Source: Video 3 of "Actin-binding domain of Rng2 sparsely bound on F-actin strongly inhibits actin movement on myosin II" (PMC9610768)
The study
The authors use purified proteins, not cells, to test how Rng2CHD, the actin-binding domain of the fission yeast IQGAP protein Rng2, affects actin filaments and their interaction with myosin motors.

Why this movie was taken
Most of the motility assays used HMM, a fragment of rabbit skeletal muscle myosin II, fixed to nitrocellulose-coated glass. Here the surface carries filaments of intact rabbit skeletal muscle myosin II instead, to check whether the way the motors are attached matters. Rabbit skeletal muscle actin filaments are labelled with rhodamine phalloidin (white on black) and imaged by fluorescence microscopy; myosin and Rng2CHD are not labelled. ATP is 0.5 mM. Left panel: no Rng2CHD. Right panel: 100 nM Rng2CHD. Playing speed is 1×; no clock is printed. Scale bars 10 µm. In the last frame the right panel is black and lacks its scale bar, probably because that clip is shorter (not stated).

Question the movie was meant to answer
How do actin filaments behave on surfaces of myosin II filaments with and without Rng2CHD?

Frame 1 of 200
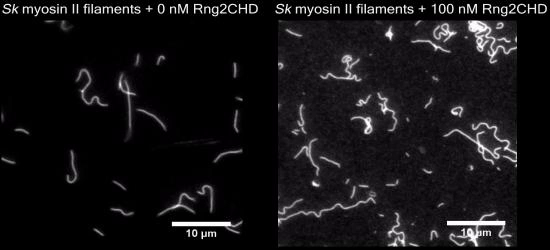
Actin filaments here lie on a bed of skeletal myosin II filaments, whose heads normally bind actin, swing, release on taking up ATP and bind again. With 0.5 mM ATP present, many heads pulling briefly and out of step should make each actin filament glide along its axis, pointed end leading. In intact myosin filaments the heads project from a thick-filament backbone, whereas HMM is attached to the glass as separate two-headed molecules. The movie asks whether Rng2CHD, which binds actin, still alters this motility when motors are presented this way.

A single frame cannot show gliding, but it does show filament shape. Without Rng2CHD, most filaments are separate and straight or smoothly curved, as expected for semi-flexible polymers that are propelled or loosely held. With 100 nM Rng2CHD, many filaments are sharply wavy, looped or gathered into tangles, although some are short and straight. Holding such tight bends takes force or attachment, so these filaments are probably pinned at several points while motors push the segments between them, making them buckle. Rng2CHD itself may also favour bending: tethered to a fluid membrane, a Rng2 fragment containing this domain curls single filaments into arcs and rings, and myosin II filaments bend them further (PMC8315802). Crosslinking or uneven landing could contribute too.

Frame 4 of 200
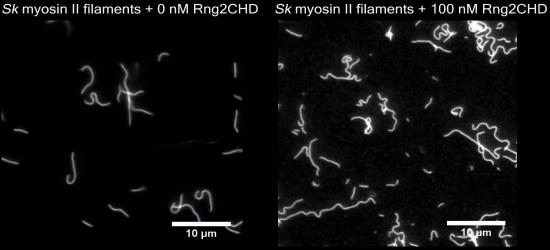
Without Rng2CHD, myosin heads are now clearly driving the actin filaments lengthwise. A long straight filament moves its leading end forward while its rear end retracts by a similar amount, a neighbour slides in to meet it, and short filaments glide and turn. Propulsion is uneven: several filaments barely move, and one winding filament has separated into two pieces at a kink. The rear of one piece advances faster than its front, deepening its bend. Pulling by motors against a local hold probably snapped it, though two filaments lying end to end could look the same. Buckling and breakage by motor forces are known from similar assays on HMM (PMC7948409).

With 100 nM Rng2CHD, nearly all filaments, straight or tangled, keep their position and shape. Because the bends neither grow nor relax, the buckling I suggested is not under way now; it may have happened before filming. Probably heads stay attached or produce little net movement on Rng2CHD-bound actin, although crosslinking could help hold the tangles.

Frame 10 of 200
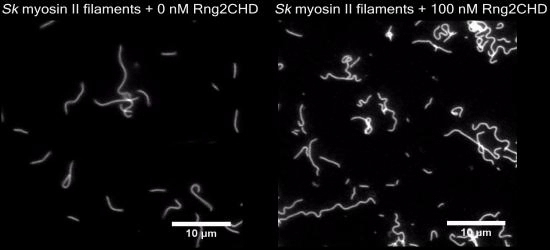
Without Rng2CHD, the myosin heads keep pulling each actin filament along its own track. The winding piece that had coiled up now unwinds as its front crosses the neighbouring cluster and its rear follows the loop through. Its partner moves away with the end nearest the break in front. Both pieces therefore run toward the same end of the former contour, as expected if one filament of uniform polarity snapped.

Local resistance still reshapes filaments: one in the cluster curls up as its rear is drawn in, and a hooked filament bends round until its tip meets its own shaft, probably because its front is held or steered while motors push from behind. A few short filaments stay put, so propulsion is not uniform.

With 100 nM Rng2CHD, even short, isolated filaments hold still. Entanglement or crosslinking between filaments cannot easily explain that, which favours Rng2CHD altering how heads hold or move actin.

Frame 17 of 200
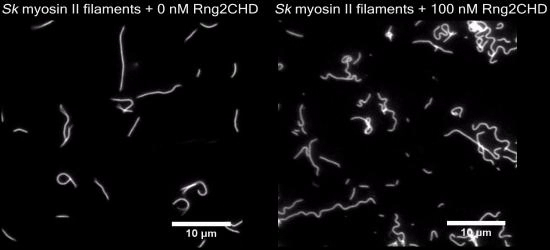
Without Rng2CHD, myosin heads pull the actin cluster apart. The long filament glides away and straightens, drawing its rear clear, while the one crossing it slides out toward the opposite side from which it entered. Crossing filaments are therefore not locked together; one small curled filament remains behind, moving little.

The hooked filament now sends its front across its own shaft while its rear is drawn into the widening loop. That makes steering more likely than a lasting hold on its front, which I had offered as an alternative. A bent filament likewise straightens as its rear follows through the bend. Two filaments approaching head-on come to lie side by side, as expected if each filament's own polarity sets its direction and heads on the surface can pull either way.

With 100 nM Rng2CHD, most filaments hold their places and bends, but a short one beside a looped tangle begins to creep lengthwise, one end advancing as the other is drawn along by about 0.4 µm. Heads may therefore still produce slow net movement. The persistent tangles contrast with the dispersing control cluster, so crossing alone cannot explain them; altered head binding or crosslinking remains possible.

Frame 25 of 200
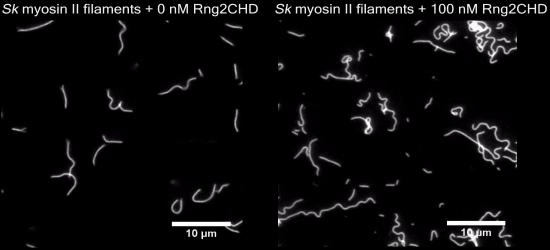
Without Rng2CHD, myosin heads carry the two side-by-side filaments past each other, and they separate in opposite directions. Neither drags the other along, so each probably runs by its own polarity. The looped filament also opens out by following its front, confirming that its crossing was not a lasting hold.

Where a front slows, the heads behind it keep pushing. The long filament turns wavy as it leaves the field, and another bends near its front as it reaches a short, stationary filament. The curl left by the cluster becomes three-armed, so it is probably two filaments rather than the one I described: one stays fixed, while the other's rear advances faster than its front and buckles. A short filament's tip blurs and then turns, consistent with a loose tip swinging until new heads catch it. Another short filament blurs as a whole and fades out inside the field, so it has probably floated off.

With 100 nM Rng2CHD, the short filament beside the looped tangle creeps on by about 0.9 µm and clears it, its leading tip bending aside. The rest stay essentially still, and their bends neither travel along them nor straighten, which favours holding along much of their length over a single stalled front.

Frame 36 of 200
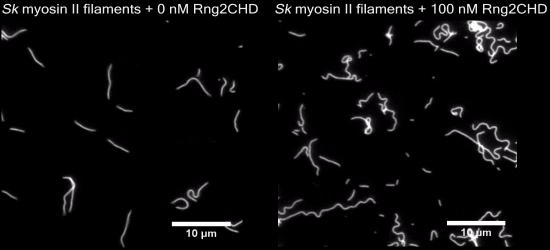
Without Rng2CHD, myosin heads both bend filaments and straighten them, depending on whether the front can advance. The filament that met a short, stationary one buckles more as its rear keeps coming. Its front then turns away and runs on, drawing much of the bend out, while the short filament stays put. So the obstacle stalls a front only briefly and does not capture it.

The three-armed curl resolves into two filaments, as suspected. One stays fixed, while the other glides off with its free end leading and straightens. Another antiparallel pair meets, slides past and separates. Beside them, one filament follows another's bend and both now run side by side, so contact can guide gliding without locking it.

With 100 nM Rng2CHD, most filaments hold their bends and positions, but a long, branched-looking one parts: its outer portion draws away along its own axis, leaving a gap. Motors pulling against a hold may have snapped it, or two overlapping filaments may have slid apart. Another filament starts to extend from a bright cluster, and two tiny ones pivot. The hold is therefore strong but not absolute, and slow axial movement continues; it remains unclear which bonds resist it.

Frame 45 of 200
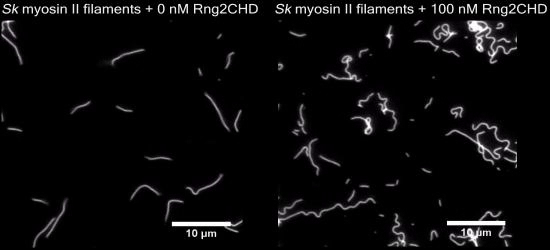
Without Rng2CHD, myosin heads can turn an actin filament around without reversing its polarity. One filament's front veers aside, curls back and runs off roughly the way it came, with the rear following through the turn. This is probably a loose tip being caught by heads at a new angle, since the surface sets no fixed direction.

Buckling is also brief: another filament crumples behind its turning front, then its bends are drawn out into a smooth arc as the front runs on. The coiled filament likewise largely unwinds. The pair running side by side cross and stay close but staggered, so any guidance by contact still leaves each free to slide. A short, held filament flexes at one end and returns, so it is probably anchored over only part of its length.

With 100 nM Rng2CHD, most filaments keep their positions and bends. The one emerging from the bright cluster extends a little further, the parted piece edges on by a fraction of a micrometre, and one small loop changes shape. Holding therefore coexists with slow axial creep and local slack, which suits strong attachment at many points that now and then gives way, rather than complete rigidity.

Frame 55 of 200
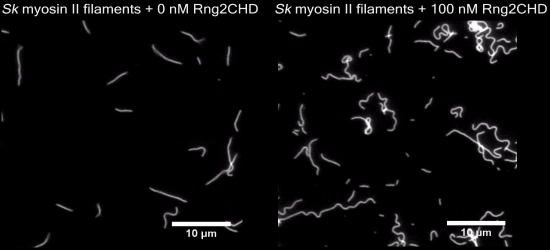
Without Rng2CHD, different kinds of hold on the actin filaments become easier to tell apart. A very short filament swivels back and forth without travelling, as expected if it is tethered at about one point, perhaps by a single stuck head. A longer hooked filament stays put while its shape coils and shifts, so it is probably held near one end as active heads push the rest.

Elsewhere, stalling is brief. One long filament's front turns sharply, its rear half buckles into a tight kink, and the kink is then drawn out into a smooth arc. Another crumples along its length, straightens and glides on until it meets a long filament head-on. The two now overlap, their leading ends bending around the contact; whether they will pass is not yet clear.

With 100 nM Rng2CHD, most filaments again hold their places and bends. The piece that parted earlier moves about 0.35 µm further along its axis, and the filament emerging from the bright cluster draws further out. Most of the shortest keep their orientation rather than swivelling like the control's, which suggests more than one attachment each.

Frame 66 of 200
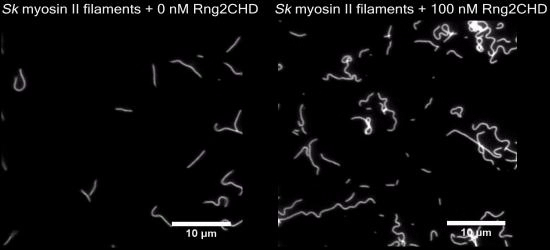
Without Rng2CHD, the head-on filaments pass each other, settling the question left open. Their leading ends cross, and one glides out of the field while the other emerges sharply bent, so the contact deflected motion without locking the filaments. Two shorter filaments also meet, form a brief X and continue. Myosin heads therefore have enough grip and force to carry each filament through a crossing.

A mobile hooked filament runs round its own bend and straightens. On the far side of the field, a front turns until the filament nearly closes into a loop. The long straight filament glides well at first, then crumples within a few frames as its front stalls near the bent survivor of the collision, itself crumpling. They may be obstructing each other, though stuck heads would look similar.

With 100 nM Rng2CHD, one wavy filament loses the tip of its curled end: a short piece separates, turns and then stays. Slow pulling against a hold may have snapped it, although an overlapping fragment coming free would look the same. The tangles otherwise persist, so crossings that are passable in the control stay fixed here, consistent with stronger surface holding, crosslinking or both.

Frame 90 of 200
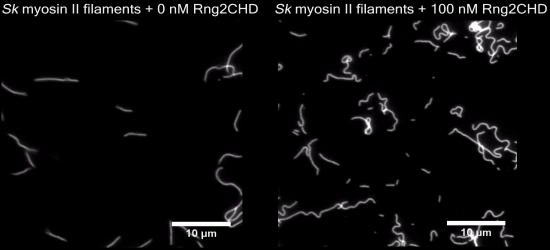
Without Rng2CHD, myosin heads release even the most curled filament. The nearly closed loop crosses itself, opens as its rear follows its front, and glides away almost straight, so the loop was a tight turn rather than a trap. A long filament makes a U-turn, runs its front alongside a short stationary one and leaves, while the short filament only bends and stays put. Being held is therefore a local property of that filament's own attachments and does not spread by contact. Another short filament keeps one end in place as the other flexes, probably because a few heads there do not let go. One of the short pair that had crossed blurs and fades out inside the field, as expected if too few heads hold it and it floats off.

With 100 nM Rng2CHD, the tangles and most filaments stay in place. A short filament slides lengthwise onto its wavy neighbour, another draws back toward the field's edge, and a bent one nearly straightens. The hold is therefore not absolute; heads probably still move actin along its axis, but far more slowly than in the control, as attachments slip or turn over.

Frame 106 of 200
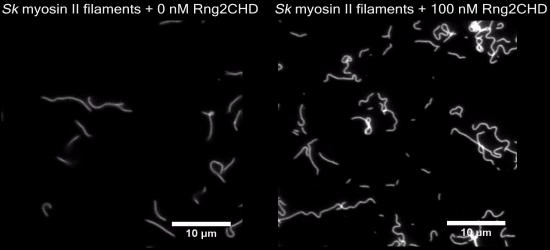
Without Rng2CHD, myosin heads carry two filaments through a tighter collision than any so far. Their fronts meet, fold over one another into a knot within a few frames, then part: one glides out and straightens, while the other curls its front back to its own shaft. Even intertwined fronts are therefore not bonded.

Stalling and release repeat elsewhere. A long filament zigzags and crumples into a compact hook as its front slows, then the front runs on and draws most of it straight. Another kinks on its way to a stationary short filament and overlaps its end, and a follower catches up with its rear; whether this chain will clear is not yet known. One short filament flexes, then glides off steadily. A few faint, smeared filaments probably have segments swinging off the surface between captures.

With 100 nM Rng2CHD, tangles and most isolated filaments stay put, but a filament at the field's edge draws its free end in by more than 1.5 µm and coils there, and a long straight one pulls its end into a small hook. Holding thus persists where the control's knot lasted only moments, though slow lengthwise movement continues beneath it.

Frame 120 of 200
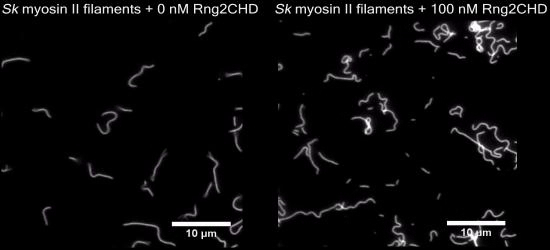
Without Rng2CHD, myosin heads clear the waiting chain by steering its leader away. Its front turns sharply beside the short stationary filament and runs off with its rear following. The follower then reaches the same filament, stalls, and its rear drives it through a zigzag into a coil. So the first stall was no permanent trap, though the follower has not yet cleared.

Motor force probably breaks two filaments. The one that had crumpled into a hook, about 7.7 µm long, runs on as a piece of about 6 µm and leaves about 1.3 µm behind. A short filament held near the field's edge since the start parts as well; one piece glides off and the other stays. The longer moving piece fades to a smear, then sharpens from its front backward and runs on in a new direction, which supports filaments partly lifting off and being recaptured. The small piece left at the hook turns, then glides away. The curled survivor of the fold-over collision unwinds too.

With 100 nM Rng2CHD, one short filament moves about 0.6 µm along its axis and a curled one shifts along its contour, while tangles stay. Releases here lead to slow creep, not to the control's gliding.

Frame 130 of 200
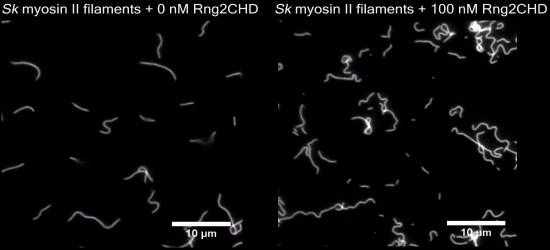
Without Rng2CHD, the piled-up follower probably snaps as myosin heads push on it. Its coil, a little over 8 µm long, parts into a piece of about 3 µm, which glides off, and an S-shaped piece of about 5.5 µm that stays. A sharp bend strained between moving and held segments could break, although two overlapping filaments separating would look alike. The short filament it had stalled against also shifts several micrometres and then slows, so that hold was reversible.

Elsewhere, two filaments slide past each other in opposite directions. One then meets a third front-on and folds over it, still unresolved, while the other coils as its own front stalls. A filament leaving a crossing stops at its front while its rear advances, and its middle bows out and blurs. This supports slack segments swinging away from the heads between held ends.

With 100 nM Rng2CHD, the tangles stay put. One tiny filament tilts and a small loop opens slightly without travelling, so attachments allow some pivoting or slack but no gliding.

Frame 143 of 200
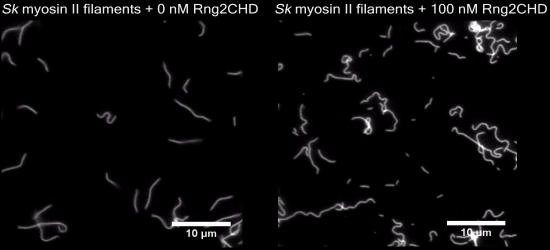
Without Rng2CHD, one filament now shows plainly what happens when myosin heads push actin that is held at one end. The S-shaped piece keeps one tip on the same spot while the rest buckles and recoils repeatedly. The fixed tip is probably its front, stuck to one or a few heads while others drive the segment behind.

Fronts that are free escape. The fold-over collision and the coiled filament beside it resolve into three separate filaments, and the one left hooked nearly straightens. The long central filament bends sharply, crosses a short one and runs on straight, and the bowed slack filament straightens and sharpens, as expected if heads recapture it. Another advances slowly with a blurred leading end, so poor capture there may limit its speed. A new crossing between several filaments curls up and remains unresolved.

With 100 nM Rng2CHD, an arched filament creeps along its own contour until its leading end meets the neighbouring tangle, its rear end being drawn in behind. One tiny filament tilts in place. The hold thus permits slow axial movement and pivoting, but shows none of the control's repeated, motor-driven coiling.

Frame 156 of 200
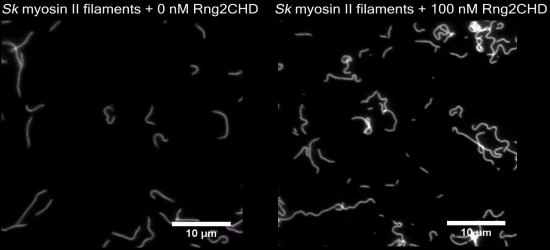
Without Rng2CHD, better capture of a front lets myosin heads speed an actin filament up. The slow filament with a blurred leading end sharpens there, gains visible length, then glides faster through two neighbours; this supports poor capture as its earlier limit.

The long central filament crumples as its front slows near a short, stationary filament, then turns sharply beside it and pulls itself into a smooth arc. The short filament then starts gliding away. Contact may have dislodged stuck heads, but a chance release would look the same.

The curled crossing separates as one member slides out, while a new one elsewhere is unresolved. Another filament's front curls back until it forms a C as its faint rear is drawn in. The S-shaped piece keeps looping and opening in place, so its hold outlasts the others'.

With 100 nM Rng2CHD, one short filament flexes and edges on by about 0.4 µm, but none moves at anything like the control's speed, so the holding persists.

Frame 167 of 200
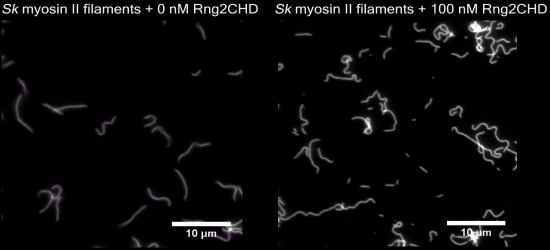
Without Rng2CHD, myosin heads probably break a held filament: a small hooked one flexes, blurs and becomes two short pieces. One stays in place and the other vanishes within a few frames, well inside the field, so it probably floated off the surface with too few heads holding it. Two overlapping filaments separating would look similar at first.

The S-shaped piece still keeps one tip on the same spot while the rest swings and recoils, so that attachment outlasts many cycles of pushing.

Free fronts keep escaping. One turns sharply beside a short bent filament and runs off; the short one then slides across its rear. Its midsection fades and sharpens again, as expected for a slack segment recaptured by heads. The crumpled crossing separates, and a hooked filament completes a U-turn. Another front curls round its neighbour into a tangle, still unresolved. A third filament appears beside them within a few frames, without entering from the edge, so it probably settled there from solution.

With 100 nM Rng2CHD, changes amount to a few tenths of a micrometre at most, so the hold persists.

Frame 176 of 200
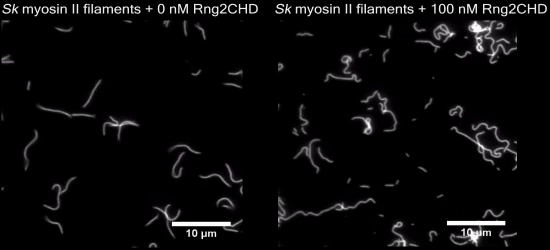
Without Rng2CHD, myosin heads turn a collision into a travelling pair. Near the S-shaped piece, an incoming filament meets a hooked one, which uncoils against it, and both glide the same way side by side, probably because they lie with the same polarity. On reaching the S-shaped piece, which until then keeps its tip on the same spot, their fronts splay, one turning aside and another crossing it.

The tangle of three also resolves: the newly settled filament moves clear, another crosses its neighbour and runs on, and a hook-shaped member stays behind. Two other filaments cross, and one arcs over the other's rear while the second's front hooks; both come free, so crossing again deflects without locking. The earlier crossing separates too, but one member moves slowly and an incoming filament catches up with it end to end. A short piece remains where this newcomer's rear passed, perhaps torn off at a stuck head, although a separate filament is possible. A new crossing near the scale bar is unresolved.

With 100 nM Rng2CHD, two short filaments creep about 0.5 µm along their axes; tangles and most others stay put.

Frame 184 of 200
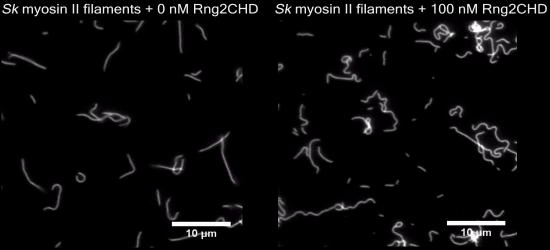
Without Rng2CHD, myosin heads roll one actin filament into a closed ring. The filament that crossed the hook-shaped one leaves it, its front keeps turning the same way, and it curls up until its ends meet. Probably the front, caught at successive new angles, has reached its own rear; a briefly stalled front would look similar. The filament that had settled there leaves the field, while the hook-shaped one barely changes place or shape, so it is probably held along much of its length.

Elsewhere a hooked filament closes into a loop, and another drives straight through it, emerging with a blurred, perhaps poorly captured tip. The loop barely shifts, so a passing filament need not drag it along. One of the travelling pair slides out of the central crossing, glides off and kinks sharply at its front, while the end-to-end filaments run into those remaining and fold up; the S-shaped piece is buried there and can no longer be followed. The crossing near the scale bar opens; two other fronts newly meet at the far side.

With 100 nM Rng2CHD, one short filament creeps another 0.5 µm along its axis; the others keep their bends and places, apart from slight tilting of short ends.

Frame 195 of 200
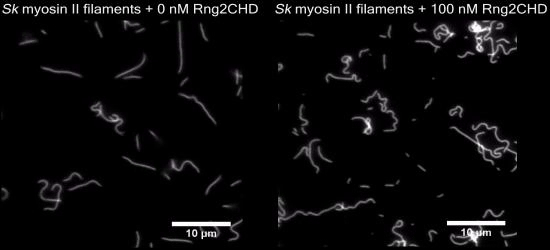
Without Rng2CHD, myosin heads quickly undo the shapes they have just made. The closed ring opens to a U within a few frames, so its ends were never joined; it then uncurls as another filament runs into it. The two far-side filaments cross as an X and separate, and one member slides out of the central tangle while the rest fold up again.

The filament that drove through the loop supports poor tip capture: its rear barely advances while its front stays blurred and seems shortened, then the front sharpens to full length, probably caught by new heads. A short filament glides across it without being held. The loop opens as its front runs on, but another filament meets its rear and blurs with it, unresolved. The held, hook-shaped filament stays put, now entangled with an incoming one.

With 100 nM Rng2CHD, tangles and nearly all isolated filaments stay in place, while one short filament keeps creeping, by a further 0.6 µm over the interval. Holding outlasts many of the control's cycles of collision and release, and the movement it allows remains many times slower.

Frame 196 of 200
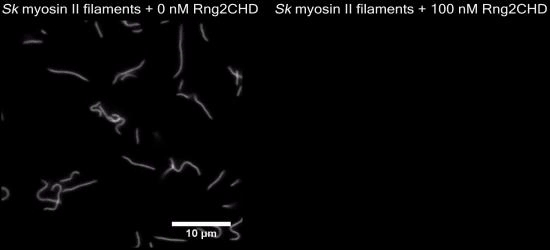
Without Rng2CHD, myosin heads still drive actin filaments along their own axes, about 1 µm for the clearest glider over this single step. Front stalling continues too: one filament's rear advances by about the same distance while its front barely moves, so its kink near the front sharpens. Another long filament bends at its tip as it arrives beside a short one. The blurred segment at the lower crossing sharpens into a zigzag, as expected if heads recapture a loose stretch, although the two filaments there have not separated. A faint short filament almost disappears well inside the field, so it is probably lifting off the surface. The central tangle remains folded.

With 100 nM Rng2CHD, there is nothing more to read. All filaments and the scale bar vanish together, which fits the clip ending rather than filaments detaching or being severed. Its last visible state is bent, held filaments, of which only a few creep.

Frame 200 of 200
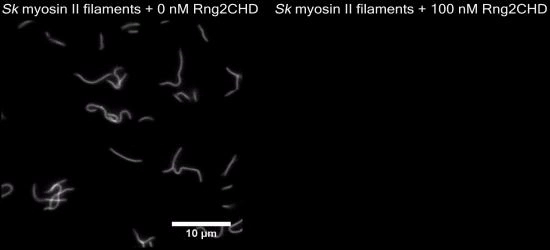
Without Rng2CHD, myosin heads still steer, stall and release actin filaments up to the movie's end. The long filament whose tip was bending turns sharply beside the short one and runs off sideways, its rear following. Close by, the filament with the sharpened kink stays stalled: its rear catches up with its front and folds it into a zigzag. Near the field's edge another bent filament straightens within two frames and runs on, so stalls differ in how long they last. The faint short filament disappears, supporting lift-off. Two filaments are drawn deeper into the tangle around the held, hook-shaped one, and an upper crossing coils as a newcomer reaches it; both remain unresolved.

The Rng2CHD panel stays blank and adds nothing. While it was visible, most of its filaments barely moved and a few crept, so Rng2CHD's suppression of gliding does not require motors presented as HMM. Strong, sustained holding by heads, probably through altered actin, fits best, but unlabelled myosin and Rng2CHD leave the bonds involved, including crosslinks, undetermined.

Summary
Actin filaments lie on myosin II filaments whose heads bind, pull and release using ATP. No clock is printed, so times are frame numbers. Without Rng2CHD, the heads drive gliding from frame 1 to frame 200, by about 1 µm per frame step for clear gliders. Fronts stall, rears keep coming, and filaments buckle, then straighten as the front escapes. Filaments pass through crossings (55–66), knots (90–106) and a ring-like curl (184–195). Some probably snap under motor force (108–111, 123–124), and a few stay held, notably the S-shaped piece that coils repeatedly from 130 until a tangle hides it after about 176.

With 100 nM Rng2CHD, wavy and tangled filaments are present from frame 1 and largely persist. Movement is greatly slowed rather than absent: a few filaments creep along their own axes by about 2–3 µm over the whole clip, at best near 0.1 µm per frame step, while most stay put. Some clusters come apart. This panel goes blank at 196, probably because the clip ends.

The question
On myosin II filaments, actin glides actively without Rng2CHD and barely moves with 100 nM Rng2CHD. The movie answers this clearly for the fields shown: between frames 10 and 140 control filaments are almost wholly rearranged, while about nine-tenths of the Rng2CHD filament area stays in place. Strong inhibition therefore does not require motors presented as HMM. The mechanism is only partly addressed. Companion movies of the study favour holding by skeletal heads: with Rng2CHD, actin settles on HMM-coated glass but not on glass without HMM, and it still moves on Dictyostelium myosin II even at 1 µM Rng2CHD. Crosslinking alone would be expected to slow actin on either myosin. Unlabelled proteins still leave the bonds unseen, and one field and one concentration cannot show variability or dose dependence.

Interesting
1. Slow creep with Rng2CHD. One short piece draws out of a bright cluster and travels over 2 µm, and a piece parted from a branched-looking filament moves about 2.7 µm, both along their axes. Heads may still produce net movement while rarely releasing. In the companion HMM movie at 200 nM Rng2CHD, filaments hardly move at all, so concentration, ATP or motor presentation may set the creep. I am sure of the displacement, less of its cause. Tracking polarity-marked filaments at several ATP levels, and without ATP, would separate motor-driven creep from slippage.

2. Partings and bends with Rng2CHD. A branched-looking filament parts by frame 36, a wavy one loses its tip at 56–58, and a bright cluster separates by 75. Opposing pulls on held actin could snap it, but overlapping filaments may simply separate; confidence is low. Rng2CHD may also make actin easier to bend: a membrane-tethered Rng2 fragment with this domain curls single filaments, although glass-fixed fragment did not form rings (PMC8315802). Two-colour filaments and runs without ATP would test both.

3. Uneven holding in control. The S-shaped piece keeps one tip fixed for over 40 frames and a hook-shaped filament stays put late on, whereas other held filaments escape. Inactive heads are a plausible cause, with moderate confidence. Removing them by spinning the myosin down with actin and ATP, or covering them with unlabelled actin, raises the moving fraction on HMM (PMC6494787) and should reduce these holds.

